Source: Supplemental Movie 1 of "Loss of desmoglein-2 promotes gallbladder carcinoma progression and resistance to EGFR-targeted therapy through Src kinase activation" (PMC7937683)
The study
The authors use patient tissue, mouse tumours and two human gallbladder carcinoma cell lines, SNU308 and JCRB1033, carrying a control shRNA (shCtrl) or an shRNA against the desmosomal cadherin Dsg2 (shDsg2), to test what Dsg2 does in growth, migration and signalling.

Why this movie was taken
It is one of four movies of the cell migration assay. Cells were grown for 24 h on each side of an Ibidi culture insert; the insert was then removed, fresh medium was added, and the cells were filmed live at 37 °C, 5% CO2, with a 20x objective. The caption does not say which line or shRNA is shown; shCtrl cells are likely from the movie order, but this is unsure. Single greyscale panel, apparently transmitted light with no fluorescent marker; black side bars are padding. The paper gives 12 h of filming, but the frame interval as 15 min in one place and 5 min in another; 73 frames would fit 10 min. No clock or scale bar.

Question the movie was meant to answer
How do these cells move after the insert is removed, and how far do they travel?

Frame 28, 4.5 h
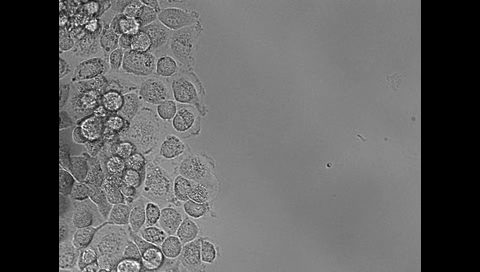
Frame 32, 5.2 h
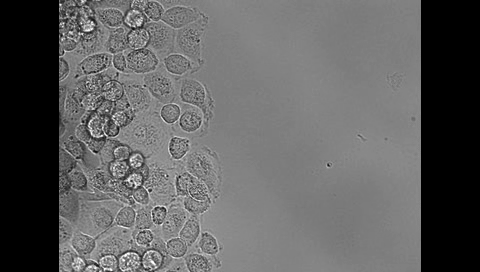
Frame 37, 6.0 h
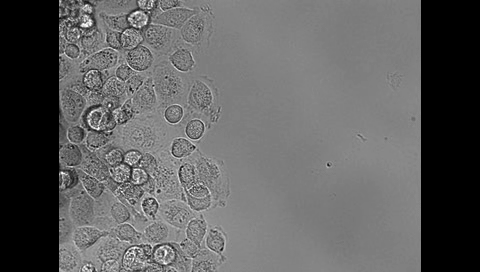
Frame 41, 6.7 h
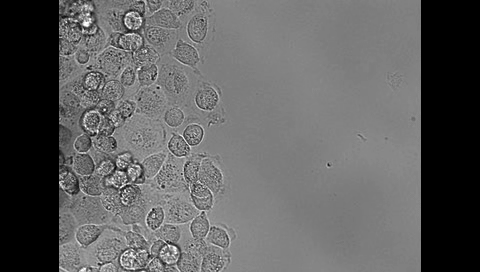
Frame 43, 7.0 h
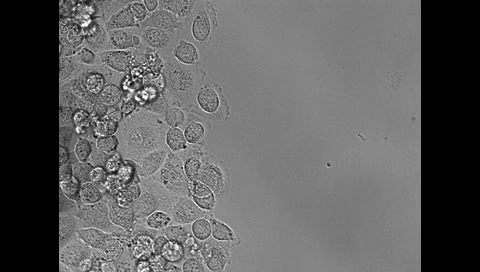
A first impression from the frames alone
Loss of lamella and compaction may be early division entry rather than failed leadership. Frames: several edge cells that withdrew lamellae or stayed smooth and compact later split. The middle cell was round for about 3 h before 7.2 h. The recruit alternated, then stayed round from about 7 h until 7.8 h. The broad leader withdrew its lamella at 6.7 h and again by 7.5 h, then erupted at 7.8 h. Established: cells dismantle matrix adhesions in G2 and round up in mitosis. Inference: part of the leader turnover that the notes read as unstable polarity may be cell-cycle-driven demotion, with neighbours taking over traction. The round phases are unusually long for mitosis alone.

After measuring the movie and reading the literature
Some edge cells pull in before dividing
At the front of one moving cancer-cell sheet, four of five tracked cells that drew in a broad spreading skirt later divided, after anything from half an hour to nearly three hours, but compact cells did not divide measurably more often than spread ones, so a compact shape alone does not predict division.

A leader must grip the substrate; a dividing cell must let go. Were 'failed' edge cells merely preparing to divide? The decisive marker tests (FUCCI, paxillin, a G2 block) cannot be run here, and the one statistical test that can be run does not support prediction: 6 divisions in 204 compact and 2 in 133 spread cell-frames, p = 0.49, with alternative scorings at 0.74-1.0. The scoring is by hand and the sample tiny, so this is absence of support, not refutation.

What is seen is narrower. Of five edge cells that lost a broad lamella, four divided before the film ended. The broad leader became compact at frames 44-46 and split from 47; a lower leader rounded at 66-70 and erupted at 71; the lower partner and upper leader took 15-16 frames. The fifth, the top leader, lost its lamella near frame 42 and stayed compact, undivided, for 32 frames. Leads of 3-6 frames fit ordinary mitotic rounding. Leads of 15-32 frames, 2.5-5 h if frames are 10 min apart, do not, and their cause is untested.

One listed case was misread. The recruit did not split at 7.8 h; that eruption was the broad leader. The recruit divided at the very end, frame 73. The middle cell was round for about 18 frames before splitting, as described, but it was small and smooth from the first frame, and its daughters stayed compact for at least 25 frames afterwards. Compactness is therefore not specific to the time before division. A dense edge cell in movie 2 also stayed compact without dividing to its last frame.

Two ideas of mine weakened when tested. Halo contrast fell before splitting in two of three measured dividers (ratios 0.63, 0.64; third 0.86), but the undivided top leader reached 0.68. The front slowed from 1.31 to 0.61 px/frame around frames 37-50, but this stall occurred along much of the edge, not just where leaders divided.

The source paper measures bulk distance, growth and invasion (Fig. 2, Fig. S4) and does not discuss this. The nearest opened paper, PMC6122981, already shows adhesion loss in G2 hours before mitosis in HeLa and U2OS cells. What remains new is only its possible appearance at this cancer-cell edge, where two dividing leaders were followed by a respreading daughter at the front. The reading is reasonable for the final half hour to an hour and unproved for the earlier hours.

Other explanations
1. Generic low-spread state, cycle-independent until the last frames: for, non-dividers, compact daughters, movie 2 dense cell, null hazard test; against, censoring. 0.6.
2. G2 adhesion loss demotes leaders hours ahead: for, lower partner and upper leader lost lamellae 15-16 frames before dividing and PMC6122981 reports adhesion loss hours before mitosis; against, two of four dividing leaders lost theirs only 3-5 frames before, top leader never divided, null hazard test. 0.2.
3. Unstable polarity or crowding: for, recruit's alternating shape, top leader, and a front-wide stall; against, does not explain final rounding of the broad leader. 0.15.
4. Frothy events are death, not division: for, violent blebbing; against, intact paired bodies persist and several respread. 0.05.
Missing tests: FUCCI/paxillin reporters, G2 or CDK1 block, longer filming. None can be run on this movie.

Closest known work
Nearest: PMC6122981 (opened). Same: adhesion falls in G2, with disassembly hours before mitosis, so retraction before division is expected. Differs: HeLa/U2OS with markers and synchrony, no migrating front. What is left as new is only the setting: a gallbladder-cancer edge with leads from about 3 to 16 frames in leaders.
PMC7617330 (opened): MDCK stencil removal releases G2-held cells within 1-2 h; differs in timing and does not address lamellae in the passages read.
PMC11348062 (opened): G2 cells move to the tip and become leaders in 3D, the opposite prediction; weaker gradients at a 2D edge.
Abstracts only: PMC9129880 (cycle and leader identity in neural crest); PMC9106588, PMC10104879 (adhesion loss at mitotic entry); PMC10165398 (interphase rounding can resemble mitotic rounding).

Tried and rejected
First front detector failed (constant 15 px), replaced. Hazard test was non-significant and weakened after correction. Clearing as a mitotic mark: margin too small against the one non-divider tested well; tip cell contrast rises instead. Local division-driven front pause: rejected by the band scan, though broad-leader slope -0.05 and upper-leader rebound 2.5 lie near the 3rd and 95th percentiles, in overlapping, non-independent windows chosen after looking. Ring tracker jumps on crowded cells. A possible cell-within-cell pair near x~200,y~200 was not pursued.

